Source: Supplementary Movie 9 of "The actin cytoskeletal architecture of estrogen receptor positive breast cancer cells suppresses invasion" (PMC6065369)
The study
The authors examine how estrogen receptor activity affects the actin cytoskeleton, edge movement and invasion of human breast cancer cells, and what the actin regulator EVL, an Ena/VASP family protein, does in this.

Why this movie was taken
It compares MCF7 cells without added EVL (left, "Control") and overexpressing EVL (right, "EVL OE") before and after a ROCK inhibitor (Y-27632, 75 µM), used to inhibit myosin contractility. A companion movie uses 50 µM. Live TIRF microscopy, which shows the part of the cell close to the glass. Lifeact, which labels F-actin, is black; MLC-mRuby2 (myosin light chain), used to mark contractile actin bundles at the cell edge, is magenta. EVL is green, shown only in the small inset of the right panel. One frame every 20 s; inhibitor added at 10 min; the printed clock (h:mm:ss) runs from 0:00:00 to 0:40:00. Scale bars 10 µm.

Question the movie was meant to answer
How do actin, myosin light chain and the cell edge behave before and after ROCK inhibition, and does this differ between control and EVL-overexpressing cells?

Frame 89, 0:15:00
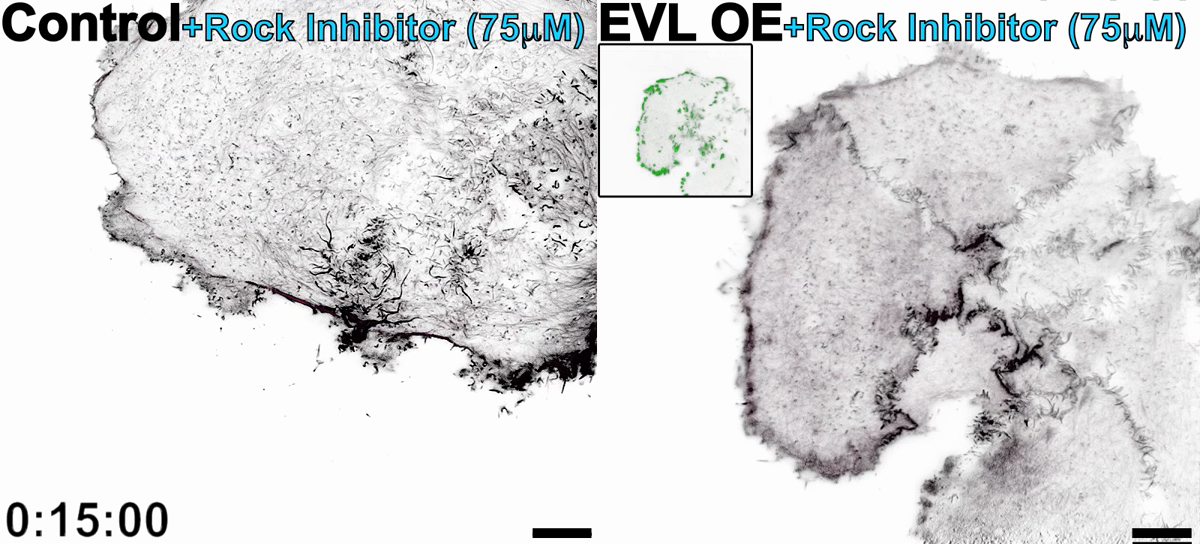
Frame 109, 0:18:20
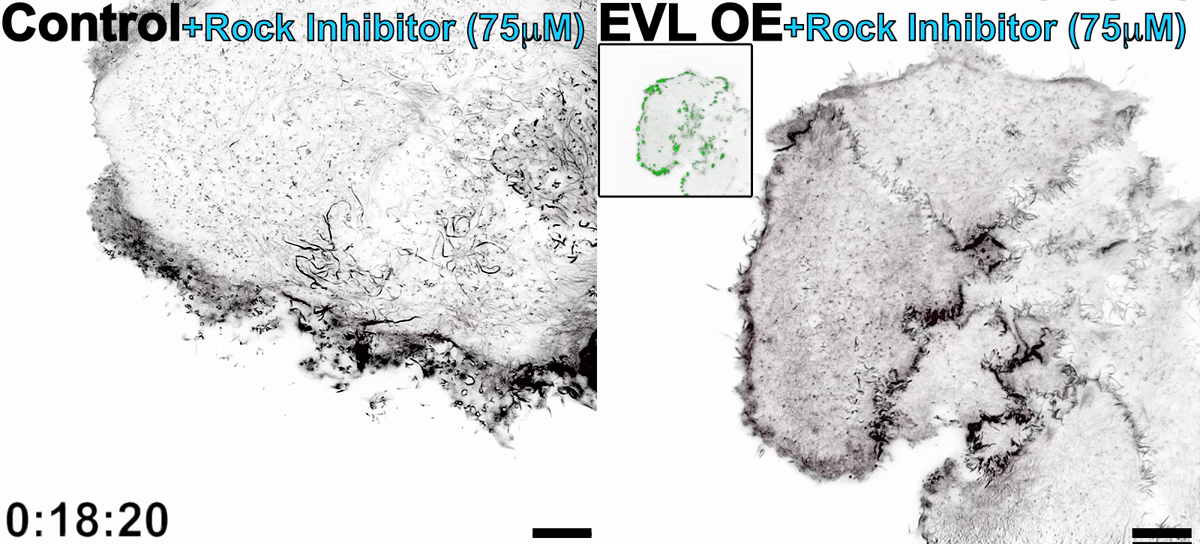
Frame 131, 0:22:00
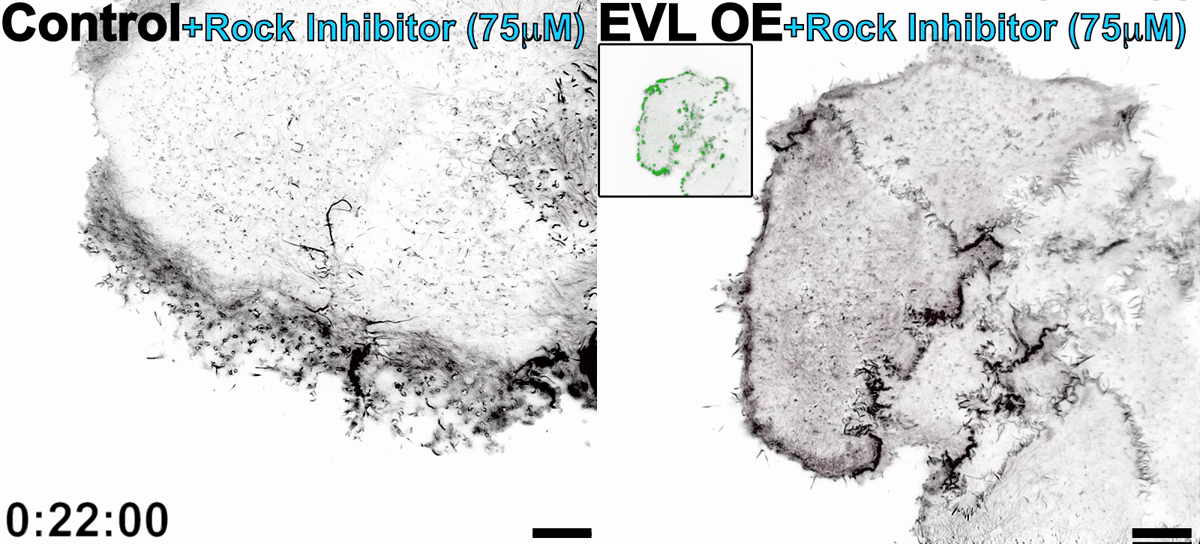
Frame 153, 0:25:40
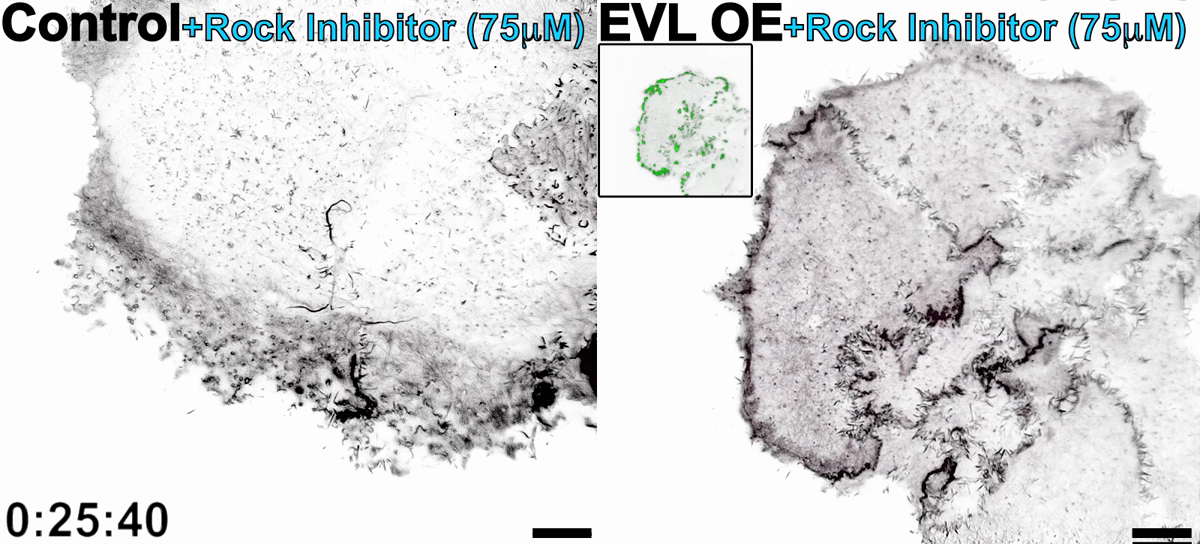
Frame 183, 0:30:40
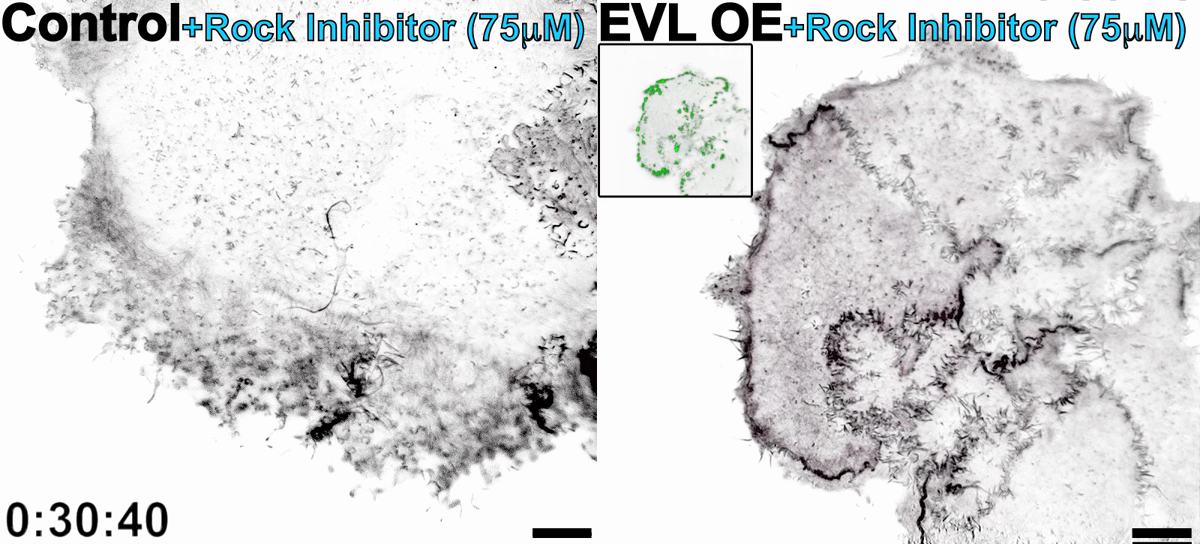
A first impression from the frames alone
EVL-rich margin stays in place after losing almost all marginal MLC, while the control margin advances broadly. Seen: both margins lose nearly all marginal MLC within a few minutes of the drug. The control then builds a wide lamella. Most of the EVL margin becomes fringed but keeps its line for about 30 min, and the inset still shows marginal EVL patches. Known: ROCK keeps myosin light chain phosphorylated, and Ena/VASP proteins usually favour filament elongation and often protrusion. Inference: EVL-linked actin or adhesions may restrain the edge with little myosin, so EVL would do more than load contractile bundles. Residual myosin below detection, different group shape, or less protrusive cells could also explain it.

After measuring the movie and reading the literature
EVL-rich edges barely advance after myosin loss
In this movie three of three edges of breast cancer cells with extra EVL moved about 2 µm or less after a drug stripped most visible myosin, while both control edges advanced 18-26 µm; the source paper already plots this, and some edges without added EVL also stay put.

The tests that would show EVL holds the edge, such as removing it acutely or measuring phospho-MLC, cannot be done from these movies. The specificity check that could be done went against an EVL-only account: 4 of 8 margins without added EVL also stayed within 3 µm after losing marginal MLC.

The observation itself is there. After 75 µM ROCK inhibitor the control's lower margin index falls from 204 to 32 between 9 and 14 min, and the left EVL margin from 174 to 19. By 39 min both control margins have advanced, 26 and 18 µm median, while 3 of 3 EVL margins have moved 1.6, 2.2 and 0.2 µm, apart from local buds. Close up, spikes and one bud leave a margin line that stays. All 33 measured EVL patches remain in place. Limits: one group per arm, an out-of-focus spell around drug addition, and MLC already falling in the EVL panel beforehand.

At 50 µM in Movie 8 the EVL edge moves 2.5 µm, and control margins 1.3 to 14.2 µm. One MLC-rich control margin, upper-left, lost its MLC and stayed at 1.3 µm; so did 3 of 3 T47D margins at 25 µM, within about 3 µm. Conversely an MCF7 margin at 25 µM advanced 7 µm by 20 min while still carrying clear MLC. Displayed MLC therefore does not by itself say whether an edge will hold. EVL patches also persist where an inner margin broke up. Across two movies, 4 of 4 EVL margins held against 1 of 5 MCF7 controls that lost MLC: a consistent lead, but cause and mechanism are untested.

The source paper already plots the contrast. Supplementary Fig. 5f is this movie, Fig. 5f the 50 µM one. Its text says EVL makes bundles more resistant. Movie 8 supports that in part, since MLC leaves the EVL edge more slowly; Movie 9 does not. Supplementary Fig. 6c shows EVL-expressing cells in collagen with protrusions after 25 µM inhibitor. What is left is a small remark: in Movie 9 the still edge outlasts its visible myosin. Mena11a, a related protein, is known to dampen MCF7 protrusion. I found no EVL test under ROCK inhibition elsewhere in my searches.

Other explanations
1. Variation between margins in protrusiveness, geometry or crowding, about 35%. For: one field per arm; Movie 8 control margins range from 1.3 to 14.2 µm; 4 of 8 no-added-EVL margins hold. Against: all 4 EVL margins go the same way, though from only two fields. T47D is a different line at a lower dose, its endogenous EVL unchecked.
2. More resistant contractile bundles or residual active myosin (the paper's reading), about 20%. For: in Movie 8 the EVL edge does lose MLC more slowly (78 at 12 min, 36 at 14, against 23-33 and 11-18 in the three MLC-rich control margins); faint residue on two Movie 9 EVL margins. Against: not slower in Movie 9; EVL top holds with almost none; and the Movie 5 MCF7 margin still carries clear MLC at 16-20 min (96, 81) while advancing 3.3 to 7.0 µm, so displayed MLC alone does not predict holding. Phospho-MLC was not measured.
3. Imaging or display artefact, about 5%. Defocus and pre-drug decline blur the MLC timing, but the edge lag lasts to 40 min, after focus recovers. The inset is nearly static; its moving grey structures argue against a frozen image, but processing persistence is not excluded.

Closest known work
PMC6065369 (opened; source): the same movie and contrast, plotted. Left over: only the remark that in Movie 9 edge restraint outlasts displayed MLC, which the text does not discuss; Movie 8 partly fits the paper's slower-loss wording.
PMC5066228 (opened, passages; nearest outside the source): Mena11a, another Ena/VASP protein, dampens protrusion; its knockdown increases protrusion in MCF7. Differs: Mena11a not EVL, growth-factor stimulus, no ROCK-inhibition test in the passages read.
PMC7239657 (opened, passages): Ena/VASP loss impairs lamellipodia and migration; reviews conflicting reports. Differs: loss of function, murine cells.
PMC3726642, PMC4714978 (openings only): myosin force and adhesions; background.

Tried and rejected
First edge measurement was cropped, redone in a check. Max-ratio MLC index is unstable in near-black pixels: it wrongly suggested retained MLC on Movie 8 control margins and late rises on EVL margins; replaced by band indices. My earlier general statement that EVL margins lose MLC as fast as control is narrowed to Movie 9, since Movie 8 shows slower loss. Frozen inset: not supported, though very stable. Movie 5 MCF7 'stalk' normals fell on an inner hole; Movie 8 control right margin had almost no starting MLC (15); both left out of the counts, as is the Movie 5 MCF7 right margin, which kept MLC. First script failed on an import.

